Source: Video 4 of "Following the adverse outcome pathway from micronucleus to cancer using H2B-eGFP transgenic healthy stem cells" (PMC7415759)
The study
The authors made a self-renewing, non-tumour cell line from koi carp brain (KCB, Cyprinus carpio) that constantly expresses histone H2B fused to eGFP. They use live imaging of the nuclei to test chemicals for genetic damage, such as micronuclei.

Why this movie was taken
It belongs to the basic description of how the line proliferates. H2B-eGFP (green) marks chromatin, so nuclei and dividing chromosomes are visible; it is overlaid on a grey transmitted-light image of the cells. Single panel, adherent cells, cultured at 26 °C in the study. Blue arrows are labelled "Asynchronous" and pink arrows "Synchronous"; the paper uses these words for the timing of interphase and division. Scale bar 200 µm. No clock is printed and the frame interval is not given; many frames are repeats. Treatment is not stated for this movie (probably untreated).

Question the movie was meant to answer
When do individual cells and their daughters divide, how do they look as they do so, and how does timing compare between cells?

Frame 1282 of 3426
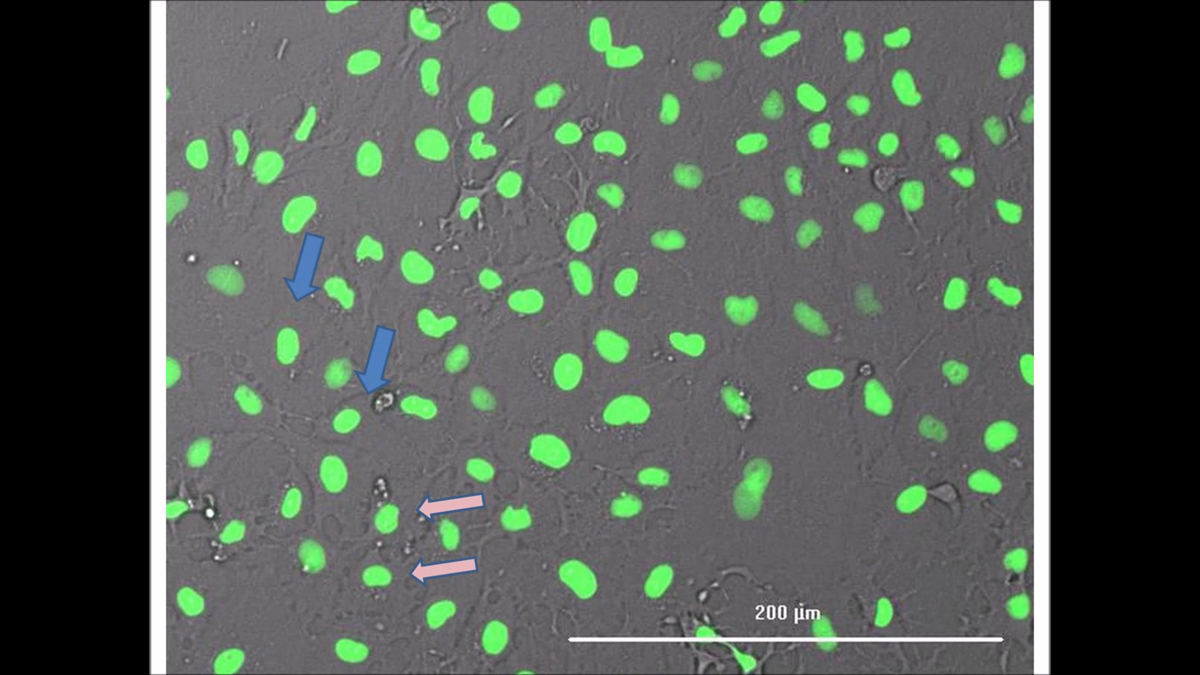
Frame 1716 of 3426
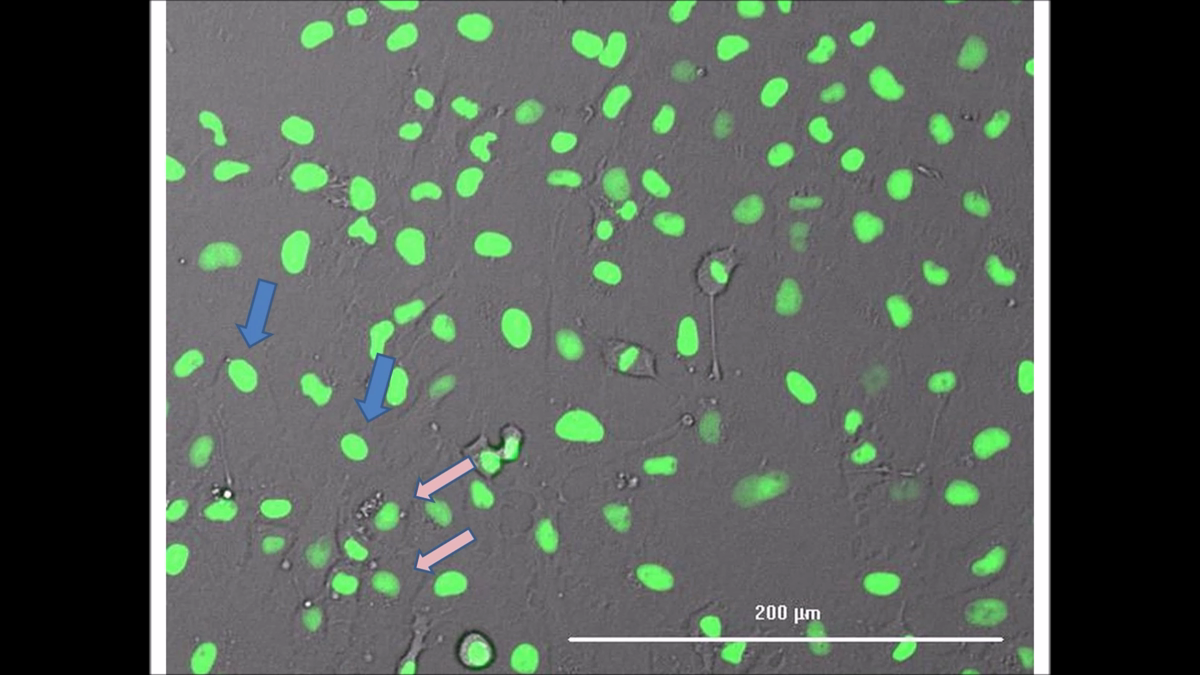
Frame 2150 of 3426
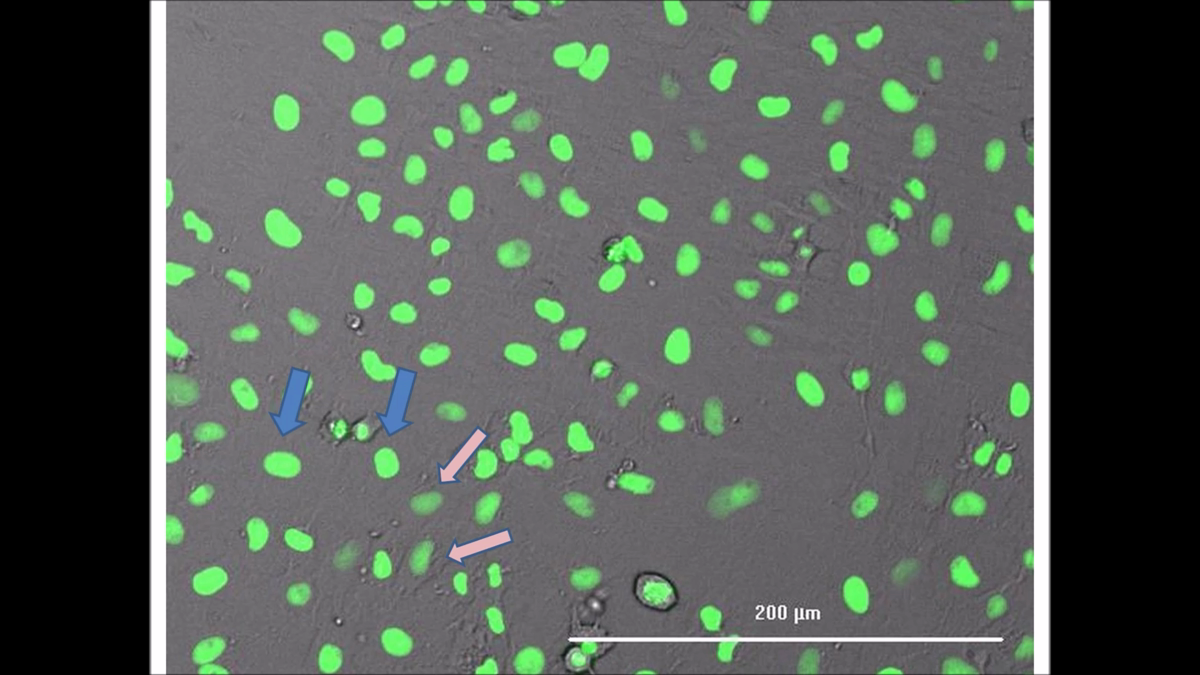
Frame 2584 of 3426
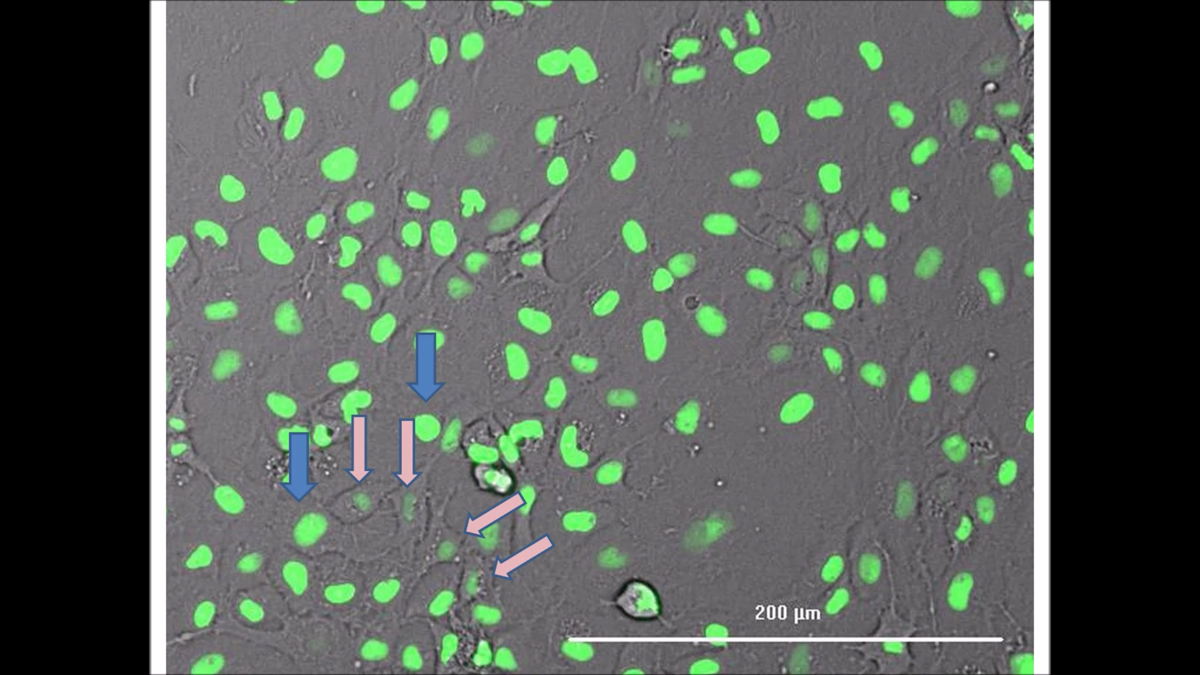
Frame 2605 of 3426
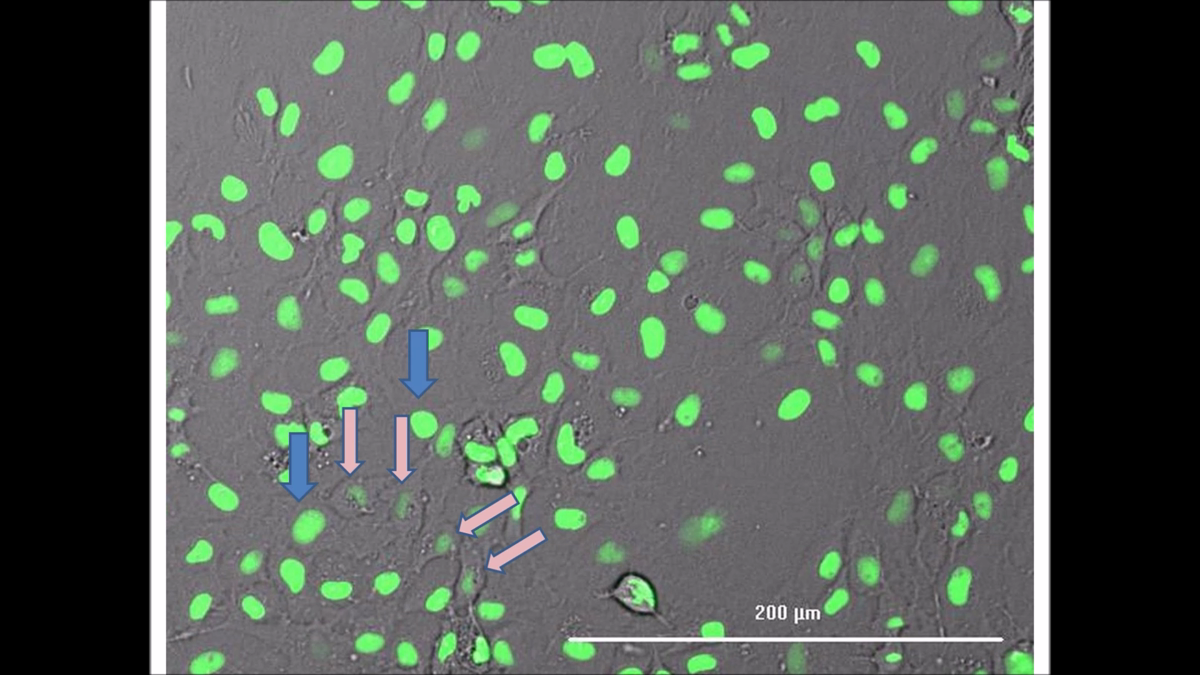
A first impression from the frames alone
Both pink-marked sisters lose nuclear H2B-eGFP in parallel before either divides. The notes measured a fall of a third to nearly half in both sisters, while the typical nucleus changed little and neither sister had divided or enlarged its nucleus. Bleaching and lamp drift should affect all cells. The matched decline suggests a state inherited from the mother, such as transgene silencing with replacement by unlabelled H2B, perhaps during S phase. This is unexpected in a line described as constantly expressing H2B-eGFP.

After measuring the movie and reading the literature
Two sister nuclei fade together before dividing
In a fish brain cell line built to glow green in every nucleus, one pair of sister cells lost about a third to nearly half of their displayed nuclear glow before dividing, but unrelated nuclei also faded and no other sister pair that could be followed faded together, so inheritance is not shown.

What cannot be tested comes first: the movie has no raw intensity, DNA dye, S-phase marker or transcript measure, so it cannot name the cause of a fading nucleus.

The fading itself is real in one pair of sisters. They separate at about frames 361-433, stay bright for hundreds of frames, fade, and divide at about 2377-2425. From 1429 to 2281 the core falls to 0.57 in the upper and 0.67 in the lower. Summed signal falls by 56% and 34% from 1405 to 2305 with half-maximum area nearly constant. Enlargement does not explain this; defocus explains it poorly, although edges soften somewhat. One unclipped neighbour does not fall, so lamp drift or bleaching alone is unlikely.

The first reading was too strong in three ways. Most nuclei sit near the display ceiling, so their steadiness is weak evidence. Among 24 objects starting below it, the median ratio is 0.90 and the lower quartile 0.62: fading is common where it can be seen. Of 78 tracked objects, 10 fall by more than 30%, including the upper sister; of the three others examined by eye, two are clean, and two further tracks probably changed through division.

Second, the match is partial. The 0.96 correlation is mostly shared trend and drops to 0.43 after detrending; the lower sister slows.

Third, inheritance rests on 1 pair. Among 7 other automatically proposed pairs followed for at least 1400 frames, 0 fade by more than 30% in both members. A correlation over 14 pairs (r = -0.25) is not a fair test, because it covers 150-750 frames after birth, before the pink sisters faded.

My preferred reading, at about even odds, is that some cells lower their output of tagged histone, and turnover plus bleaching reveal it. Similar slopes in other fading nuclei and very faint granddaughters fit. Silencing, S-phase replacement and inheritance remain untested.

The paper calls expression constitutive and uses Video 4 only for division timing; nothing in the passages and Figs 1, 2 and 4 reports fading. The nearest opened paper shows CMV silencing in piggyBac stem-like cells; correlated sister transcription is also known, while insulated piggyBac reporters can be stable. None of 3 other movies gave a clean repeat. What is new is one live example, of practical use because dim nuclei may be missed in counts.

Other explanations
1. Clipping hides fading in most bright nuclei, so the sisters only look special; the process may be a common one. For: most nuclei sit near core 105-124, and a quarter of 24 unclipped objects fall to 0.62 or less (some may have divided). Against: the upper quarter of those hold or rise (1.04 or more). It explains the contrast with other cells, not the fall itself. 0.30 as the main reason for the contrast.
2. Replacement by unlabelled H2B in S phase, without lower transgene output. Could hit all cycling cells behind the clipping. Untested. 0.12.
3. Focus, flattening, thickness or overlying cells. For: 2D view only, some edge softening, shared patch. Against: half-maximum area unchanged, integrated signal down, nearby nuclei not falling alike. 0.13.
4. Bleaching or lamp drift alone. Against: an unclipped neighbour rises 70 to 78 and at least a quarter of unclipped objects do not fall. 0.03 as sole cause; likely a contributor once synthesis drops.

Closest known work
Nearest: PMC3979777 (opened, passages). CMV-driven RFP in piggyBac falls over 2-3 weeks in mesenchymal stem-like lines through DNA methylation and partly deacetylation. Same promoter and transposon; differs in population data over weeks, mouse cells, no lineage. What is left as new: one live sister pair losing a histone label within a single interphase, cause unknown.
PMC6418128 (opened, passages): sister mouse ES cells have strongly correlated, often synchronous transcription with memory across generations. Short-lived luciferase reporters, not a histone tag.
PMC3869926 (opened, passages): insulated piggyBac GFP reporters with no detectable silencing over 10 months; bears against easy silencing.
PMC2408727 (opened, passages with little on this point; abstract): gradual fall of GFP-positive marrow cells under doxycycline. Regulated transgene, in vivo.
PMC4417590 (abstract only): CMV-GFP silencing in lentivirally transduced blood progenitors.

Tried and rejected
First segmentation run returned nothing and was rerun on every twelfth frame. A threshold-area integrated measure shrank with brightness, so half-maximum area was used. Nuclei 217 and 185 fade together but are already separate when first seen and no division is visible; not counted as sisters. The 14-pair correlation was dropped as evidence because its window ends before the pink sisters fade. Apparent falls in other movies were dying cells, a brief track and a fragment. A later-window, hand-verified sister test was not run. Frame interval unknown, so no hours or half-lives are claimed.

